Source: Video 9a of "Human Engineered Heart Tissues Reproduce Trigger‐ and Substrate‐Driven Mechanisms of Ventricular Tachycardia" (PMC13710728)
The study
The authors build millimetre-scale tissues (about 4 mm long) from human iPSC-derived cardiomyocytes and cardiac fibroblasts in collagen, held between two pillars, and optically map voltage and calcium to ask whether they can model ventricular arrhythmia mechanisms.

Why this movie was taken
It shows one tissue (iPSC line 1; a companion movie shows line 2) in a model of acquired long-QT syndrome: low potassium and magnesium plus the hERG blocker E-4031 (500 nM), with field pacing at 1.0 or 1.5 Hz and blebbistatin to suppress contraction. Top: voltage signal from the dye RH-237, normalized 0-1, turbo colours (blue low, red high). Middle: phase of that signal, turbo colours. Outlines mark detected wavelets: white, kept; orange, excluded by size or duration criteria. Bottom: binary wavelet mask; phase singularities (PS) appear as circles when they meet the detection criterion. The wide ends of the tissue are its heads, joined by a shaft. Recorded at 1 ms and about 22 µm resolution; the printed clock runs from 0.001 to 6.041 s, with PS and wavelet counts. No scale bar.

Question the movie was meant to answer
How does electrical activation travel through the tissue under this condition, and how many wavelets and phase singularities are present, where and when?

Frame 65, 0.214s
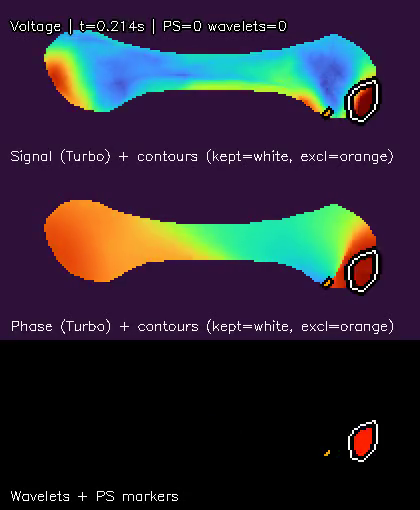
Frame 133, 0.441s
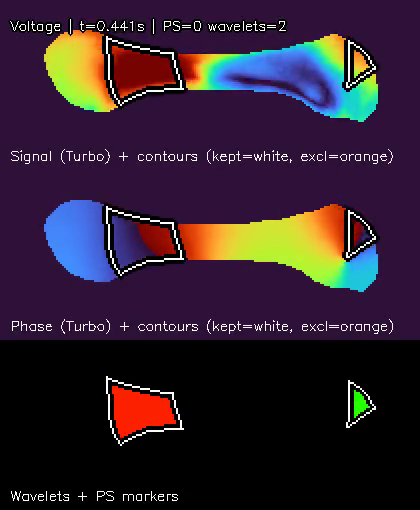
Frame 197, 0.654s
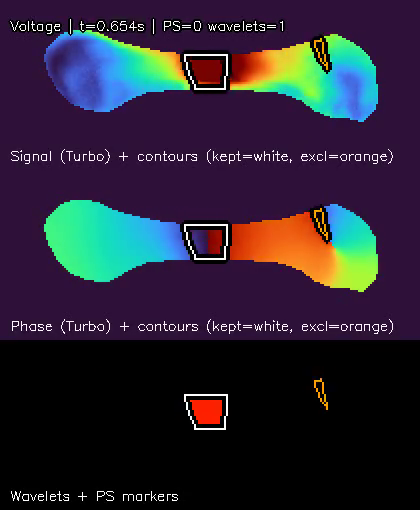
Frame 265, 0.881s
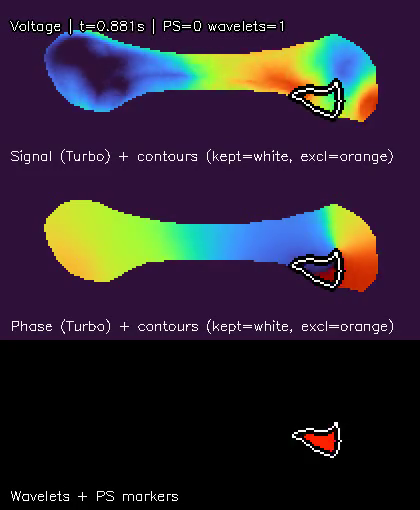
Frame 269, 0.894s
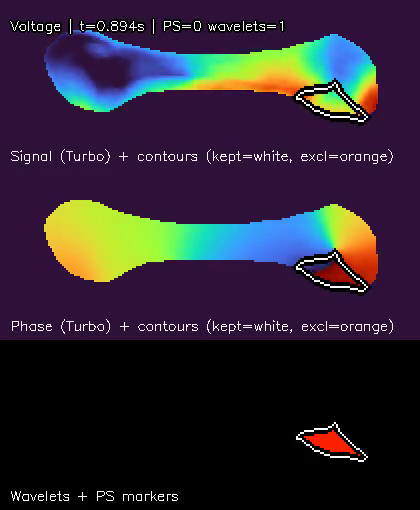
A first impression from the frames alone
One recovery curve may predict every far-head lag and both missed beats. I compared the time from each far-head start to a near-corner beat with the lag that followed, using the onset times in the notes. A recovery time of about 1.1 s gives a lag of about 0.02 s; 0.64 s gives 0.12-0.14 s; 0.55 s gives 0.15 s; 0.52 s gives 0.22-0.24 s; 0.41-0.44 s gives no response. The points are almost monotonic across both groups, with a block threshold between about 0.44 and 0.52 s. The frames fit: the far head is near minimum at 0.85, 1.48, 3.45, 4.13 and 4.83 s and then responds late, but is still partly depolarized near 2.2 and 5.5 s, when it fails. Delays over 0.1 s despite near-minimum signal suggest refractoriness outlasting repolarization. Inference: the apparently disorganized tissue may reduce to one deterministic recovery rule, which predicts near-1:1 following at 1.0 Hz and a nearly in-step restart around 6.15 s.

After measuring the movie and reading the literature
Far end of heart tissue skips beats, Wenckebach-style
In one drug-stressed strip of human heart tissue whose near corner fires 1.5 times a second, the far end answered 7 of 9 beats, tending to answer later before each of its two skips, but a single recovery curve does not predict each delay.

Not testable here: stimulus times, S1-S2 pacing and what follows 6.04 s; the control movie was not measured. Everything about cause is inference from one tissue.

What is seen is simple. The near corner fires 9 of 9 times on a 0.666 s lattice, within about 22 ms, which is 1.5 Hz; I infer that it follows the field pacing. The far head answers 7 of 9. Its delays run 0.03, 0.10, 0.20 s, skip, then 0.03, 0.12, 0.12, 0.22 s, skip. The trend to later answers before a skip is real but not strict: one step is flat at the head edge and reverses when the earliest head pixels are used.

The proposed law is weaker. In regular pacing, recovery time within a run equals the period minus the previous delay, so growing delays fall on a falling curve whatever causes them. Random increasing delays gave a mean rank correlation of -0.80; the tissue gave -0.79. Where the two runs overlap they disagree: recoveries of 0.564 and 0.565 s gave 0.197 and 0.123 s. What survives is that both skips had shorter recovery than every response, in 63 of 63 definitions, although the cut-off shifts with definition.

At 2 of 2 skips the far head had not finished repolarizing: its middle stood at half and a third of full signal. That fits ordinary refractoriness from long action potentials. Diastolic interval orders the delays somewhat better than activation recovery, but fails in 49% of definitions, misses one beat by 34-64 ms, and one conducted beat also came before full repolarization in mid-head. Refractoriness outlasting repolarization cannot be judged, because the signal is clipped at zero for 20-30% of the time.

The far half is not one unit. After the first skip the head edge and a neck/shaft site light up separately; in the third beat the neck/shaft fires while the edge wave is still in the head. After the second skip the neck/shaft rises from about 5.96 s, before the corner beat due near 6.14 s, which contradicts the predicted in-step restart. It may be a triggered beat or a very late response.

The source text reports lost capture, shortened diastolic interval and block tied to slow repolarization, and reads this movie as VF-like fragmentation. Figure 7 could not be displayed. Growing step delays then block are known in rabbit AV node (PMC10154624), and N:M locking maps in human iPSC heart cells (PMC12900431). What remains is one new example of a known behaviour; the single deterministic rule is not supported.

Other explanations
Not mutually exclusive with the best explanation.
1) One-variable recovery rule (the reader's). For: drops and responses separate. Against: unequal lags at equal recovery, null simulation gives the same ordering, early restart. About 7%.
2) Two far-side sites, far edge plus neck/shaft (x about 130-170 px). For: separate foci with a gap at 2.854-2.868 s; neck/shaft fires at 1.89-2.05 s while the edge wave is still in the head; shaft lag out of step with the edge; in the beat after the first drop the shaft precedes the corner by 27-46 ms in 6 of 7 definitions, not in the 50% one. Coupling between the sites untested. About 35% as a needed component.
3) Spontaneous or triggered beats in the far half. For: onset about 0.14-0.18 s before the next lattice beat at 6.0 s (1 clear event); the paper reports acceleration beyond pacing and EADs. Against: edge starts lag lattice beats by 0.03-0.22 s in 7 of 7; the 6.0 s event could be a very late response to 5.47 s. About 15% as main cause.
4) Refractoriness outlasting repolarization. For: 0.22 s lag at edge DI80 of 0.08 s. Against: 2 of 2 drops occur before repolarization ends, and the signal is clipped at 0 for 20-30% of the time in the far head. Cannot be settled.
5) Display or filter artefact (sigma 4, 25 Hz low-pass, 2-98% renormalization): can shift onsets, hard to see it making drops on a lattice. Under 5%.

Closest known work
Nearest opened: PMC10154624 (passages), optical mapping of rabbit AV node: step delay grows 26 to 89 ms over beats, then a beat is blocked; diastolic interval and recovery time are invoked. Differs: AV node, no hERG block.
PMC12900431 (passages): human iPSC-cardiomyocyte spheroids under periodic stimulation show N:M locking reproduced by a one-dimensional phase map. Differs: spontaneously beating spheroids, phase resetting rather than a follower region.
PMC10064840 (passages): rabbit hearts, 50% K/Mg plus 0.5 uM E4031; long-APD islands with unidirectional block. No Wenckebach analysis in the passages read.
PMC13710728 (source, passages): loss of capture, shortened DI and block in the same model.
Left as new: only an instance, one aLQTS engineered tissue with Wenckebach-like partial capture of one head. Other Wenckebach hits were seen as openings only.

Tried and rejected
- Seven onset thresholds, three far-head ROIs plus earliest far-head pixels, against corner onset and fitted lattice: no single-valued lag curve near 0.55-0.65 s.
- Beats 4-7 used to predict beats 2-3: beat 2 within 10 ms with either variable, beat 3 missed by 34-67 ms.
- Null of random increasing lags: same ordering as the data.
- Diastolic interval instead of recovery: better on rank, fails in 49% of definitions, DI80 no better in prediction.
- Restart prediction: neck/shaft too early.
- Other movies: no matching geometry seen; lags not measured, control not measured.
- Not possible in any movie: S1-S2 latency, 1.0 Hz in this tissue, stimulus times, continuation past 6.04 s.

